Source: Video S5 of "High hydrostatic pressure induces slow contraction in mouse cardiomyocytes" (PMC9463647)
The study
The authors isolate ventricular cardiomyocytes enzymatically from the hearts of adult male C57BL/6J mice, put them in a high-pressure chamber on an inverted microscope, and film how live cells behave under hydrostatic pressures of up to 20 MPa (ambient pressure is 0.1 MPa).

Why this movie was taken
It belongs to the description of cell shape and structure under pressure, and shows a cell during sustained 20 MPa. It is a single-panel, bright-field grayscale movie with a 40× objective; there is no fluorescent marker. Cells in this set-up are in normal Tyrode solution with calcium, at room temperature (23–25 °C), and no drug is mentioned for this movie. Images in this set-up were recorded at 1 frame per second; the printed clock runs from 00:00 to 06:00, read as minutes:seconds, which fits the 361 frames. The moment at which pressure is applied, and whether it is released within the movie, are not stated. Scale bar 20 µm.

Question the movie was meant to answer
What happens, if anything, to the shape, size, surface and internal structure of a cardiomyocyte during sustained 20 MPa pressure, and when?

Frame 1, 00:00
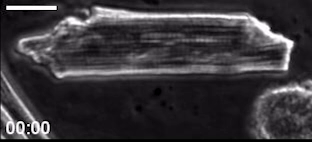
This ventricular cardiomyocyte is relaxed and structurally intact. It keeps the long rod shape of a healthy isolated cell, roughly 108 µm by 23 µm, with straight flanks and stepped, ragged ends where intercalated discs once joined it to its neighbours. Lengthwise bands inside are probably myofibrils with rows of mitochondria between them, and the close-up shows only a faint cross-banding consistent with sarcomeres. The sarcolemma looks smooth along both flanks, with no blebs.

In such cells, depolarisation opens L-type calcium channels, the sarcoplasmic reticulum releases more calcium, and myosin pulls on actin until SERCA and the sodium–calcium exchanger clear the calcium again. Relaxation also needs ATP to detach myosin heads. The rounded, granular neighbour has lost its rod form and is probably a hypercontracted, injured myocyte, a common result of enzymatic isolation, so it cannot be blamed on pressure.

Hydrostatic pressure pushes equally from all sides, and water is nearly incompressible, so 20 MPa should barely squeeze the cell by itself. What it can shift are reactions that change volume: protein assembly, channel gating, pump cycles and lipid packing. The test is whether this resting rod shortens, thickens, or loses its smooth surface or internal order. Whether pressure is already on cannot be told from this frame.

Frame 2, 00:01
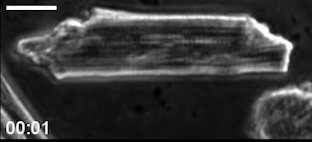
The cardiomyocyte stays relaxed over this second. Its end-to-end length is unchanged to within a few tenths of a micrometre, whereas an unloaded mouse myocyte typically shortens by several percent in a twitch, which would be several micrometres here. Cross-bridge activity therefore looks low at both sampled moments, as expected if resting calcium is low and ATP is available. A brief twitch lasting a few hundred milliseconds could still fall between frames taken one second apart.

The cell shifts sideways by roughly half a micrometre, and its lengthwise bands look softer. The rounded neighbour also shifts slightly the same way, so this is probably a small movement of the cells or chamber plus a focus change, not loss of myofibril order. Pressurisation could flex the chamber in this way, but that is a guess. The sarcolemma remains free of blebs, and the stepped end keeps its form, apart from a slightly blunter corner that defocus could explain.

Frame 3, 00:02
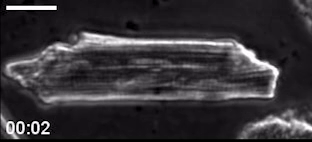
The cardiomyocyte remains relaxed while it and its rounded neighbour are carried about 11 µm in the same direction and by a similar amount. Active shortening would draw the cell's ends toward each other, but here both ends travel together: length changes by less than about 1%, near measurement error, the mid-cell width is steady, and the sarcomere striations keep their spacing of about 1.87 µm. Movement of the chamber or of the layer the cells rest on therefore explains this better than contraction. It probably marks pressurisation: three of the study's other pressure movies lurch or refocus within the same few seconds of the clock, while its steady ambient-pressure movie does not. This movie itself carries no pressure mark.

The lengthwise bands look crisper again, including a thin bright line along the middle, which supports the earlier defocus reading over any loss of myofibril order. The sarcolemma shows no blebs, and the extra fringe at the stepped shoulder is probably focus too. The dark spot now over the lower flank was already there before the cell moved under it, so it is not a new organelle or lesion.

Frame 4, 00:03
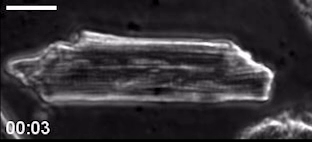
The cardiomyocyte has now shortened, the first sign of force generation in this movie. Its stepped end is drawn toward the cell middle by about 2 µm, while the tapered end and the rounded neighbour barely move, so the chamber shift seen a second earlier cannot explain it. Overall length falls by roughly 2–3%. Tilting the cell enough to look this much shorter would throw one end far out of focus, and it stays sharp.

The stepped end keeps its outline and moves as a unit, so the shortening lies in the cell body, where sarcomeres are probably sliding closed. The tapered end may be better anchored to the glass. Any thickening is near the measurement limit.

A spontaneous calcium release could cause this, as could a pressure effect on calcium handling or cross-bridges. Re-lengthening would suggest a twitch or calcium wave; persistence would suggest sustained activation. The sarcolemma shows no blebs, and the lengthwise bands remain ordered.

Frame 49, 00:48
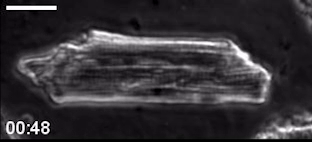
The cardiomyocyte holds its contraction and deepens it. It shortens from about 106 to 100–101 µm, mostly by 00:10 and then by slow creep, with no re-lengthening at the moments sampled. A twitch relaxes within about a second, so sustained cross-bridge activity now fits better. Calcium could be mildly raised, or pressure could be favouring actin–myosin binding at near-resting calcium; bright-field cannot separate these.

The tapered end now makes most of the travel, about 4 µm inward, which weakens my earlier suggestion that it was anchored. Features along the body move progressively less toward the stepped end, so shortening is spread through the cell, as if many sarcomeres close slightly, without a local contraction band.

Compression by 20 MPa should cut length by only about 0.3%, and the width has not narrowed, so squeezing cannot explain this. Ordered bands, faint striations and smooth, bleb-free flanks argue against hypercontracture. The neighbour's edge also recedes early, through movement, shape change or focus.

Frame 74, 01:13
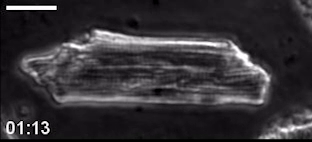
The cardiomyocyte keeps contracting slowly, losing about another 1.5–2 µm to reach roughly 98 µm, around 9% shorter than at the start. The shortening creeps, with the tapered end travelling inward while the stepped end moves only a few tenths of a micrometre, and most of the travel seems to come in the second half of the interval. A spot beside the lower flank stays put, so chamber drift does not explain it.

No re-lengthening appears, which further weakens the twitch or single calcium-wave reading. Slow creep suits a low level of sustained cross-bridge cycling, probably set by raised calcium, by pressure acting on the myofilaments, or by both. Rigor from ATP loss remains possible, but the ordered bands and faint striations show no collapse into hypercontracture.

Any thickening is too small to measure. The flanks stay bleb-free; a minute spur at the stepped corner could be membrane, debris or focus. The injured neighbour's edge recedes again, through contraction or movement.

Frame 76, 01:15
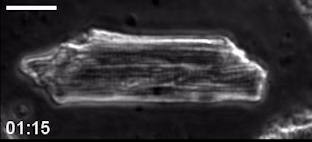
The cardiomyocyte fires a fast contraction on top of its sustained one, then relaxes. By 01:14 both ends have jumped toward the middle, the tapered end by about 4 µm and the stepped end by about 2 µm. That is roughly 6–7% of cell length, while nearby particles stay almost still. By 01:15 the cell has re-lengthened to about 97 µm, perhaps 1 µm short of where it began. The stepped end also settles about 1 µm sideways, so the cell probably pivoted slightly on the glass.

This suits a brief calcium release, either a spontaneous action potential or a fast calcium wave; one-second sampling cannot separate them. Either way, myosin can still detach and calcium can presumably still be cleared, so rigor, which I left open earlier, now looks unlikely. The twitch returns to a shortened baseline, suggesting a reversible calcium-driven beat superimposed on a slower, steady activation. The flanks stay bleb-free and the bands ordered.

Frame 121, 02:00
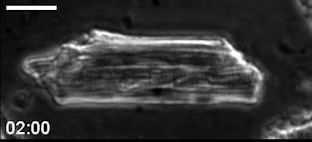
The cardiomyocyte goes back to slow, sustained shortening after its twitch. It holds its length until about 01:22, so the micrometre or so not recovered after the beat stays lost. It then creeps from about 97 to 95 µm, some 12% shorter than at the start. The stepped end now makes most of the travel, reversing the earlier pattern, while the tapered end draws in mainly during the later half. A fixed spot beside the lower flank rules out chamber drift. Which end moves therefore probably reflects changing grip on the glass rather than where the cell contracts.

No second beat appears at the sampled moments, though brief ones could be missed. Low-level cross-bridge cycling remains the best explanation; raised resting calcium and a direct pressure effect on the myofilaments are still indistinguishable. Faint striations and lengthwise bands persist, with no local contraction band. The flanks stay smooth; a tiny spur recurs at the stepped corner, perhaps puckered membrane, but it is not a clear bleb.

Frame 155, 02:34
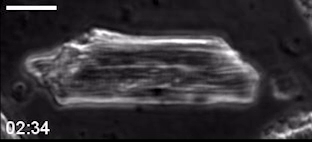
The cardiomyocyte nearly stops creeping for most of this interval, then appears to be caught in another fast contraction. Its length stays close to 95 µm until about 02:28, drifting by no more than about half a micrometre. By 02:34 both ends have moved inward by roughly 1 µm each, leaving it about 92–93 µm long.

The stepped end is smeared along the cell's axis and the faint striations are lost there, while the lengthwise flanks and nearby particles stay fairly sharp. This suits a cell moving during the exposure better than defocus or sarcomere damage. A second calcium-driven twitch is therefore probable, whether an action potential or a wave, but one frame cannot show whether the cell is shortening or relaxing. Re-lengthening would confirm it.

The plateau suggests that the sustained activation is approaching a balance with internal elastic resistance. Until 02:28 the striations persist and the flanks stay bleb-free. The ragged object near the stepped end appears separately from the cell, so it is probably debris, not a shed bleb.

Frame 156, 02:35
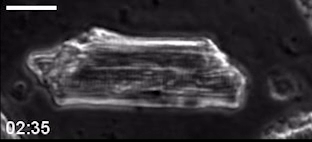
The cardiomyocyte is still contracting: it shortens from about 92 to 86 µm within one second, leaving it roughly 20% shorter than at the start. The 02:34 frame therefore probably caught an early part of this contraction. The stepped end travels about 5 µm inward and the tapered end less than 1 µm, while a particle beside the tapered end stays put, so drift cannot explain it. Inner features move by intermediate amounts, increasing toward the stepped end, so sarcomeres are probably closing along much of the body.

The stepped end is now sharply outlined, supporting motion blur over damage a second earlier. Fine cross-banding is visible again, and the flanks show no clear blebs, which argues against hypercontracture.

A cell-wide calcium release would usually shorten a mouse myocyte faster, so shortening that continues across two frames may favour a calcium wave, but closely spaced beats are possible. Re-lengthening has not yet appeared, so a lasting step in activation remains open.

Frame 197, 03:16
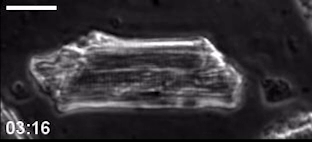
The cardiomyocyte now holds a deeper baseline and fires a cluster of fast, reversible contractions on top of it. It never returns to about 92 µm, so the 02:34–02:35 shortening was at least partly a lasting step. From a baseline that regains about 86 µm, it dips near 02:42 and 02:49 and then contracts hard at 02:54, losing about 11–12 µm within one second, the largest beat so far. The tapered end moves in by nearly 8 µm and the stepped end by about 4 µm, and roughly 8 µm are regained by 02:55. Smaller dips of 2–3 µm follow at 02:59 and 03:02. The cell then holds near 84 µm from about 03:05, roughly 22–23% below the start.

Repeated calcium releases over steady activation would fit, as spontaneous action potentials or waves. Re-lengthening within a second shows that myosin still detaches, so full rigor remains unlikely.

The mid-cell is only about 2 µm wider than at the start, near 25 µm. If volume is nearly conserved the cell must also have thickened in depth. Mid-body striations persist at about 1.47 µm, down from about 1.87 µm at the start, so sarcomeres have closed by much the same fraction as the whole cell and order is kept. The tapered end looks blunter and crumpled; a small rounded profile in its shoulder could be folded sarcolemma or an early bleb.

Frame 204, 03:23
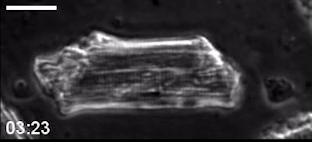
The cardiomyocyte fires another fast beat on its raised contractile baseline, recovers almost fully, then begins to shorten again. It drops from about 84 to 77 µm by 03:17, with both ends drawn inward and the tapered end blurred by motion. By 03:18 it is back to about 82 µm, and by 03:20–03:22 it holds near 83.5 µm. This fast, cell-wide shortening suits a calcium release spread through the cell, by an action potential or a fast wave. Its rapid reversal shows that calcium is probably still being cleared and myosin still detaches.

After the beat the whole cell sits 1–2 µm off position, then slides back, suggesting a loose grip on the glass. The particle beside the tapered end moves with it, so it is less fixed than I said earlier.

At 03:23 both ends are inward again, leaving about 81.5 µm; this could be a new beat or another step. Cross-striations persist, and the rounded profile in the tapered shoulder has not clearly grown.

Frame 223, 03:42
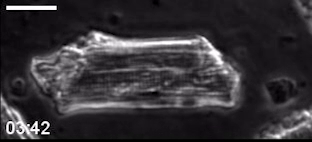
The cardiomyocyte relaxes from the 03:23 dip and then holds a steady partial contraction. It re-lengthens from about 81.5 to 83 µm by 03:26, almost entirely through the tapered end sliding outward by about 1 µm, so that shortening was a small reversible contraction rather than another lasting step. A weak or local calcium release could produce it, though one-second sampling may have missed a larger peak.

From 03:26 the length stays between about 82.5 and 83 µm, roughly 23% below the start, and any residual creep is within measurement error. No further beat appears at the sampled moments. Low-level cross-bridge pull is therefore probably balanced by restoring forces from compressed sarcomeres and the cytoskeleton, as in the earlier plateau but at a shorter length.

Cross-striations and lengthwise bands persist, so the contractile lattice remains ordered. The rounded profile in the tapered shoulder neither grows nor detaches, which fits folded sarcolemma better than an expanding bleb.

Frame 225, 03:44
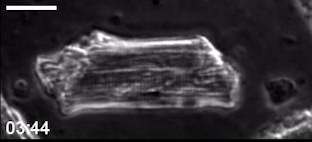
The cardiomyocyte fires another fast beat from its steady partial contraction and is mostly relaxed again a second later. It shortens from about 82.5 to 75 µm by 03:43, roughly 9%, with the tapered end drawn in about 5 µm and the stepped end about 2 µm while debris beyond the stepped end stays put. By 03:44 the stepped end is back and the tapered end is still about 2 µm inward, leaving the cell near 80.5 µm. As after the 03:17 beat, this may be recovery in progress rather than a lasting step.

A calcium release spreading through the cell, by action potential or fast wave, remains the best fit. The beats so far are irregular: a lone one at 01:14, a cluster between about 02:34 and 03:02 that includes the large 02:54 beat, then 03:17, the small dip at 03:23 and this one after 20 quiet seconds. Bouts and pauses like these suit spontaneous release, whose timing depends on sarcoplasmic reticulum refilling, better than steady pacing, but calcium is not measured here.

Cross-striations remain visible at 03:44, at about the same spacing as before the beat, and the folded tapered shoulder shows no expanding bleb.

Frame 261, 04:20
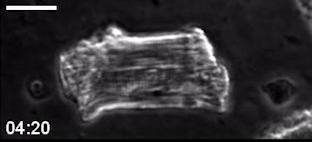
The cardiomyocyte finishes relaxing from its last beat, then beats more and more often while its baseline sinks. It regains about 82 µm by 03:50, so the incomplete return at 03:44 was recovery in progress. A beat of about 5 µm at 03:52 reverses within two seconds. From 03:57 it contracts over two frames to about 75 µm, recovers only to about 80 by 04:03, and dips again at 04:04, when the tapered end is smeared by motion, and at 04:12. From 04:13 it shortens in closely spaced steps with little recovery between them, to about 73 µm at 04:15 and 67 µm at 04:20, roughly 38% below the start. The earlier plateau was therefore only a temporary balance.

Spontaneous calcium releases that begin to overlap would fit, with too little time to clear calcium between them; calcium overload is a guess that bright-field cannot test. The shortening is no longer even. Mid-body striations stay near 1.4 µm between contractions, about 25% below the start, while the cell as a whole has lost considerably more. The extra loss lies in the ends, which crumple and flare, and from about 04:15 a dark border separates the disordered stepped end from the striated middle. Hypercontracture is therefore probably starting at the ends. A smooth lip at the tapered end could be loose sarcolemma or early blebbing. Another cell drifts past first, but no causal contact is clear.

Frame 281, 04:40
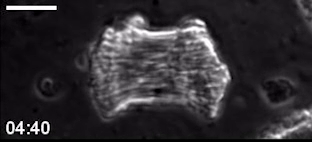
The cardiomyocyte contracts in rapid, large beats, each only partly reversed, and passes into probable hypercontracture. It first re-lengthens from 67 to about 72 µm by 04:24, so the 04:20 frame partly caught a transient contraction. It then loses about 7 µm at 04:25, recovers most of it, loses about 9 µm in one second at 04:29, and dips again at 04:31, 04:34 and 04:37. It still regains about 4 µm by 04:39 before shortening again at 04:40, when it is roughly half its starting length. Some myosin must still detach between beats, so this is not full rigor.

The stepped end makes most of the 04:25 beat, moving in by nearly 6 µm, but the tapered end makes nearly all the net travel. The middle stays near 28–29 µm wide while both ends flare to about 40 µm. Mid-body striations can be followed near 1.4 µm until about 04:28 and faintly to 04:33, then blur into wavy, broken bands, so the disorder that began at the ends has probably spread inward and thick filaments may be crumpling against Z-discs. Calcium overload could drive this; failing ATP supply could now contribute. Neither is measured.

The surface changes too. A smooth, rounded dome roughly 7 µm across rises on the upper shoulder of the tapered end by 04:29 and stays, either a bleb or a fold of bulging sarcolemma. A faint thin-walled ring appears beside the tapered end from about 04:36–04:37; it could be a second bleb, but its attachment is not clear.

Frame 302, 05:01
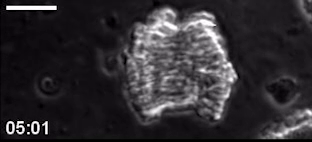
The cardiomyocyte is still contracting and partly relaxing, even at about half its starting length. It swings from about 56 to 51 µm and back to 55, then to 48 and back to 54 by 04:54, before dropping from 52 µm at 04:58 to 44 µm at 05:01, almost 60% below the start. Some myosin must therefore still detach and something still re-extends the cell, so full rigor does not fit. Repeated calcium releases, perhaps over rising calcium overload, could drive this. Whether the last drop reverses is not yet shown.

The tapered end makes the net travel, while the stepped end slides slightly outward, so the cell is slipping too. The flanks now fold between the swollen ends, and the bands become short and wavy. Even spacing would need sarcomeres near 0.7 µm, so myofibrils are probably buckling and crumpling.

The rounded dome on the tapered shoulder keeps its size while the cell beneath it shortens, so it is not ballooning. The faint ring follows the tapered end back and forth without clear growth, so it is attached or dragged along, and it could be a bleb or loosely tethered debris.

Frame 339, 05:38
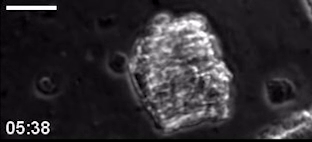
The cardiomyocyte keeps beating weakly while it settles into hypercontracture. After 05:01 it regains only 1–3 µm between small contractions at about 05:06 and 05:09, so most of the 05:01 drop has not reversed, and by 05:15 it is about 40–41 µm long, a little over 60% below the start. Both ends draw in and the cell pivots. It then holds this length apart from brief contractions of 1–2 µm near 05:24 and 05:28, when the body swells sideways by about 2 µm and some frames are smeared by motion, and returns each time within a second or two. From about 05:30 to 05:38 its outline and texture barely change.

The wavy lengthwise bands break into coarse granules by about 05:20, mainly in the half nearer the lower flank, suggesting that myofibrils have collapsed. The weak reversible beats show that some myosin can still cycle and detach, so full rigor does not fit, although crumpled, jammed filaments or failing ATP could explain why so little motion is left.

Along the tapered end, a thin smooth outline separates from the granular mass from about 05:15, leaving a dark gap, as if sarcolemma were lifting off. The ring beside it now looks like a dark body and wobbles while the cell is still, weakening the bleb reading; loosely tethered debris is possible.

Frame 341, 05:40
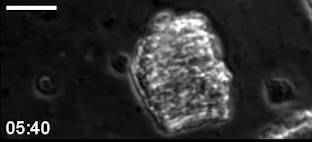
The cardiomyocyte makes another brief, partly reversible contraction after about ten quiet seconds, somewhat larger than the weak beats of the previous half-minute. It shortens from about 41 to 38–39 µm by 05:39, mainly through the tapered end drawing in 2–3 µm, and by 05:40 it is back near 40 µm. The upper flank swells outward by about 3 µm and then retreats, as expected if contents of nearly fixed volume are squeezed sideways, while distant debris stays put.

Full rigor therefore remains unlikely: some myosin can probably still cycle and detach, perhaps during a calcium release. Elastic recoil of the crumpled interior probably does the re-extending. The coarse granular texture returns largely unchanged, so the structural collapse persists.

A smooth bulge along the stepped end near the upper flank fills out at 05:39 and mostly subsides, suggesting loose sarcolemma rather than a growing bleb. The dark body beside the tapered end travels in and partly back with the cell, so it is attached or dragged along, which weakens the loose-debris reading.

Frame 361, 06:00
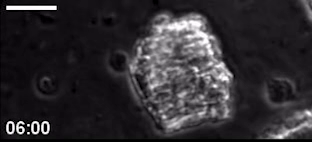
The cardiomyocyte finishes settling from its 05:39 contraction within about three seconds, then stays hypercontracted and nearly still to the end. It remains about 40–41 µm long, a little over 60% below its start, and the coarse granules keep their pattern from 05:43 onward. No beat appears in these last seconds, but quiet spells have ended in contractions before, so this does not prove rigor. Sustained calcium overload, ATP depletion and jammed, crumpled myofibrils could each hold it here.

The cell is now wider than it is long, yet its projected area is roughly 40% below that of the original rod, so it has probably also thickened in depth or lost volume. The rounded dome on the tapered shoulder persists without ballooning, and the dark gap under the tapered end's outline remains, consistent with loose sarcolemma. The dark body there wobbles by up to a micrometre while the cell is still, so it is at most loosely tethered.

The movie ends without recovery. The study's ambient-pressure cell keeps its length and sarcomere spacing for three minutes, so slow shortening is not what every cell on this stage does, but this one cell, with no pressure release, cannot by itself show that pressure caused the collapse.

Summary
A cardiomyocyte shortens when calcium lets myosin pull actin; it relaxes when calcium is cleared and ATP detaches myosin. At 00:00 this cell was a relaxed, ordered rod about 108 µm long, with sarcomeres near 1.87 µm. After a brief carry with its neighbour at 00:02, it began shortening at 00:03. Sarcomeres reached about 1.72 µm within three seconds, then crept to about 1.58 µm by 02:30, with order preserved. A lone fast beat came at 01:14. The 02:34–02:35 shortening left a deeper baseline, and a cluster of reversible beats followed, the largest at 02:54. Quiet holds near 84–82 µm were broken by beats at 03:17, 03:43, 03:52 and 03:57. From then the beats crowded together and recovered less: 67 µm at 04:20, half length by 04:40, 44 µm at 05:01. Order failed first at the ends, while the middle kept striations near 1.4 µm until about 04:28; coarse granules filled the cell by about 05:20. Weak beats continued to 05:39, and the cell ended hypercontracted at about 40 µm.

The early creep need not require raised calcium: the study's calcium movie at 20 MPa shows no rise over 30 s, and its cell treated with the myosin inhibitor BDM does not shorten. In skeletal muscle, pressure potentiates submaximal active force but leaves resting force unchanged [PMC10003533]. The beats probably do reflect calcium release. Overload, then failing ATP, could explain the late collapse, but neither was measured.

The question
The movie answers what happens and when: slow shortening from 00:03 (01:13), a shorter but striated cell (03:16), crumpled, flared ends (04:20), and a granular cell wider than long (06:00). Mid-cell width rose only about 2 µm by 03:16. The flanks stayed smooth at first; the tapered end folded from about 03:16, a rounded dome rose on its shoulder by 04:29 (bleb or bulging fold), and sarcolemma possibly lifted there from 05:15. Elastic compression is far too small to explain this. Pressure probably arrived at about 00:02, since other pressure movies from the study lurch or refocus then and the ambient one does not. The ambient cell kept its length for three minutes. The slow shortening therefore fits a pressure effect; the later collapse is one cell, with no pressure release, so its cause is less certain.

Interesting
1. Fast beats came in bouts, not at steady or smoothly shrinking intervals: one at 01:14, a cluster from 02:34 to 03:02, a few to 03:43, then near-continuous beating from 03:52. Overlapping spontaneous calcium releases could cause this; one frame per second misses the briefest, so I am only modestly sure. Fast calcium and voltage imaging, with and without ryanodine-receptor block, would test it.

2. By 04:24 the middle's sarcomeres were only about 25% shorter, while the whole cell had lost about a third of its length. The ends hypercontracted first, behind a visible border; I am fairly sure. Calcium imaging there would show whether overload enters at the ends. The cell still partly re-lengthened at half its length and at 05:40, which does not fit full rigor.

3. Projected area fell by roughly 40%. The cell may have thickened in depth or lost water and ions; I am unsure which. Confocal volume imaging with a membrane dye would decide, and would show whether the shoulder dome is a true bleb.

